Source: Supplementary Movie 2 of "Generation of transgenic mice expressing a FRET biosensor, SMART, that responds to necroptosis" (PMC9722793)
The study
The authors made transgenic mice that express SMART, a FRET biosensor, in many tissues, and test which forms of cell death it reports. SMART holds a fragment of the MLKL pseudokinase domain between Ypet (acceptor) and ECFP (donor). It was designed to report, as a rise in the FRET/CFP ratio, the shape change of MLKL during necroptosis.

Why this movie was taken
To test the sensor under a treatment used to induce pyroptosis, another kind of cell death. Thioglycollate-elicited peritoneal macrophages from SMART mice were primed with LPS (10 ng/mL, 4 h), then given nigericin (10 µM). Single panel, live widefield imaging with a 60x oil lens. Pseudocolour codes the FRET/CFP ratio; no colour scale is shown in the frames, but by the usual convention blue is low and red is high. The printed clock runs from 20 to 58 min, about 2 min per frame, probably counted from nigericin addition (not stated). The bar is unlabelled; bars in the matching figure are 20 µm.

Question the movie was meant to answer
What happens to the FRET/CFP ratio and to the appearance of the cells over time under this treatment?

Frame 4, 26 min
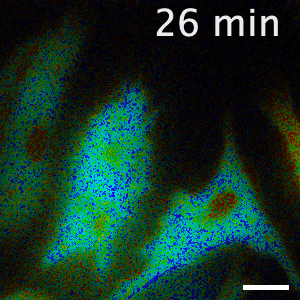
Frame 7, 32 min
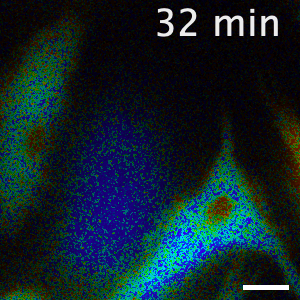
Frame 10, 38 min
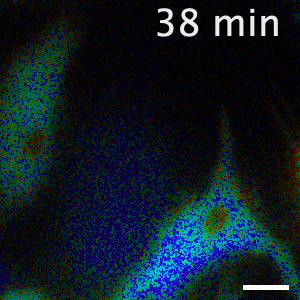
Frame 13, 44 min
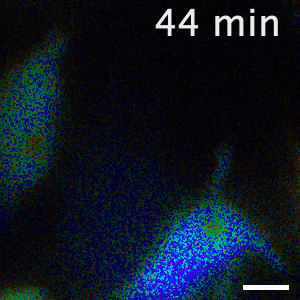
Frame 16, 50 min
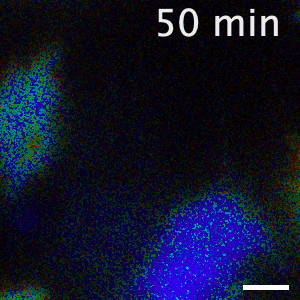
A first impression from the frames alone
SMART ratio drops cell-wide within one interval, before most sensor is lost, in two cells about 20 min apart. Frames: each cell moves to the low end of the ratio scale between two consecutive frames while most of its signal remains, and no transient rise is seen. Established: MLKL activation should raise the ratio, nigericin exchanges K+ for H+, and YFP acceptors are acid- and ion-sensitive. Inference: the sensor may give an all-or-none negative readout of a late pyroptotic step, such as pH or ion equilibration across an opened membrane, or proteolysis of the sensor. A signature opposite in sign to necroptosis could help separate the two deaths, if it is not only a fluorophore artefact. The dim central remnant stays low-ratio although other dim regions read high, so low intensity alone does not explain the fall.

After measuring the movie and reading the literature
Death sensor reading falls as macrophages burst
In two of five nigericin-treated macrophages in view the FRET sensor's ratio stepped to the bottom of the display before most of the sensor had leaked out, in one of them after a long slow fall; the paper already reports the decrease, and low-ratio end states also appear in its other death panels.

No raw channels, membrane dye or pH reporter exist for this movie, so its cause cannot be tested here; what follows is order and size of change only.

Two of five cells in the field step to the bottom of the ratio scale; one does so cleanly. Between 28 and 30 min the central cell goes from about 1.29 to 1.18 at matched brightness while keeping 77% of its total brightness. The triangular cell steps between 48 and 50 min, but had already lost twice as much ratio slowly, sits near the display floor, and steps as the whole field brightens. Neither shows a prior rise. Synthetic blur of the pre-step frames leaves the ratio unchanged or slightly higher, so defocus is not the cause. Two neighbours also read lower at frame 6 while brightening; in the left one the change vanishes at matched brightness, and the cropped bottom-left cell was not matched. All five cells drift down over the movie, as LPS-only cells also tend to in Fig. 2c, so the drift is not evidence of a nigericin effect.

The dim nuclear shadow vanishes at both steps. Blur accounts for most of this in the central cell but not in the triangle. I infer, without a membrane marker, that the membrane opens about then. Leakage alone should remove both fluorophores together. Ionic change or cleavage would fit a persistent low ratio; acid quenching alone should be relieved on opening to medium, yet frames 6-9 stay low. ATP loss has the wrong sign.

A pyroptosis signature is poorly supported. Low-ratio end states appear in single still series of LPS/5z7Ox/GSK'872 macrophages, apoptotic MEFs and a necroptotic macrophage. Yet a purely generic effect is not secure either: the necroptotic cell of movie 1 stays at the ceiling while losing about a third of its brightness, and another ECFP-EYFP probe left necrotic cells without a ratio change.

The fall is not new. The source says the ratio 'eventually decreased', cites this movie and prints the same cell turning blue. The original SMART paper reports a decrease before SYTOX entry under CCCP. Only the order, ratio step before most leakage, in two cells sampled every 2 min, is left unreported: a modest detail.

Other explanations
Overlapping, so the figures are not a partition.

1. Nigericin acidification quenching Ypet: about 25% for the step. For: nigericin exchanges K+ for H+ (established); CCCP lowers the SMART ratio before permeabilisation. Against: cells step 20 min apart, and ratio does not recover as the cell leaks (1.180, 1.174, 1.173, 1.182 in frames 6-9; near the floor, so partly censored). Not tested.

2. Cleavage of the sensor: about 15%. For: sharp and irreversible. Against: no direct evidence. Not tested.

3. Low-ratio autofluorescence revealed by sensor loss: about 10% for the step, higher for frames 10 onward. Against: 77% of brightness stays at the step, then decays.

4. Leakage alone, the paper's suggestion for necroptosis: about 10%. Against: one polypeptide carries both fluorophores, and ratio moved before most brightness left.

5. Focus, illumination or display artefact as main cause: about 5% for the central step, about 15% for the triangular one, whose step coincides with a field-wide brightening and is near the floor. Against: a check blur test and matched controls.

6. ATP loss acting on CFP: rejected as direct cause; ATP lowers YFP/CFP, 2.57 to 1.64 from 0 to 10 mM, so its loss should raise the ratio.

For the slow decline, photobleaching or drift common to treated and LPS-only cells is as good as acidification.

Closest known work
PMC9722793 (opened; source): the same fall, same cell and frames, in text and Fig. 2b; lacks order relative to leakage.
PMC6203740 (opened; nearest other paper): CCCP-treated L929 cells, ratio not increased and 'on the contrary, rapidly decreased over time even prior to SYTOX positive staining'. Same sensor family, direction, non-necroptotic death, and fall before permeabilisation. Differs: L929 cells, uncoupler necrosis, not described as one step. Its movie and figures were not seen.
PMC5253725 (opened): ECFP-EYFP caspase probe lost from necrotic cells without ratio change.
PMC2974648 (opened): ATP lowers YFP/CFP of CFP-YFP constructs.
PMC3009963 (opened): YFP extinction at low cytosolic pH marks plant programmed cell death.
PMC2271053 (opened): lists pH and ion insensitivity among FRET-pair criteria.
PMC13345548 (abstract only): calcium-calpain axis in pyroptosis.
LEFT AS NEW: only the order of events in pyroptotic macrophages, ratio step before most signal loss, in 2 cells.

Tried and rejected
Defocus as cause of the ratio step (synthetic blur). Brightness bias (matched bands). Repeated frames. ATP loss. Nuclear filling as a general companion of the step: dropped for the central cell, where blur mostly explains it. Nigericin as cause of the slow decline: dropped, no specific support. Decoding positive control: recovers the known necroptotic rise, level 1.2 to 7.0 in movie 1 and about 5.5 to 7.0 in movie 3. Movie 3 cannot test the end state because the cell leaves focus. The central remnant from frame 10 on is too near background to carry a ratio. Searches found nothing closer than the SMART papers.

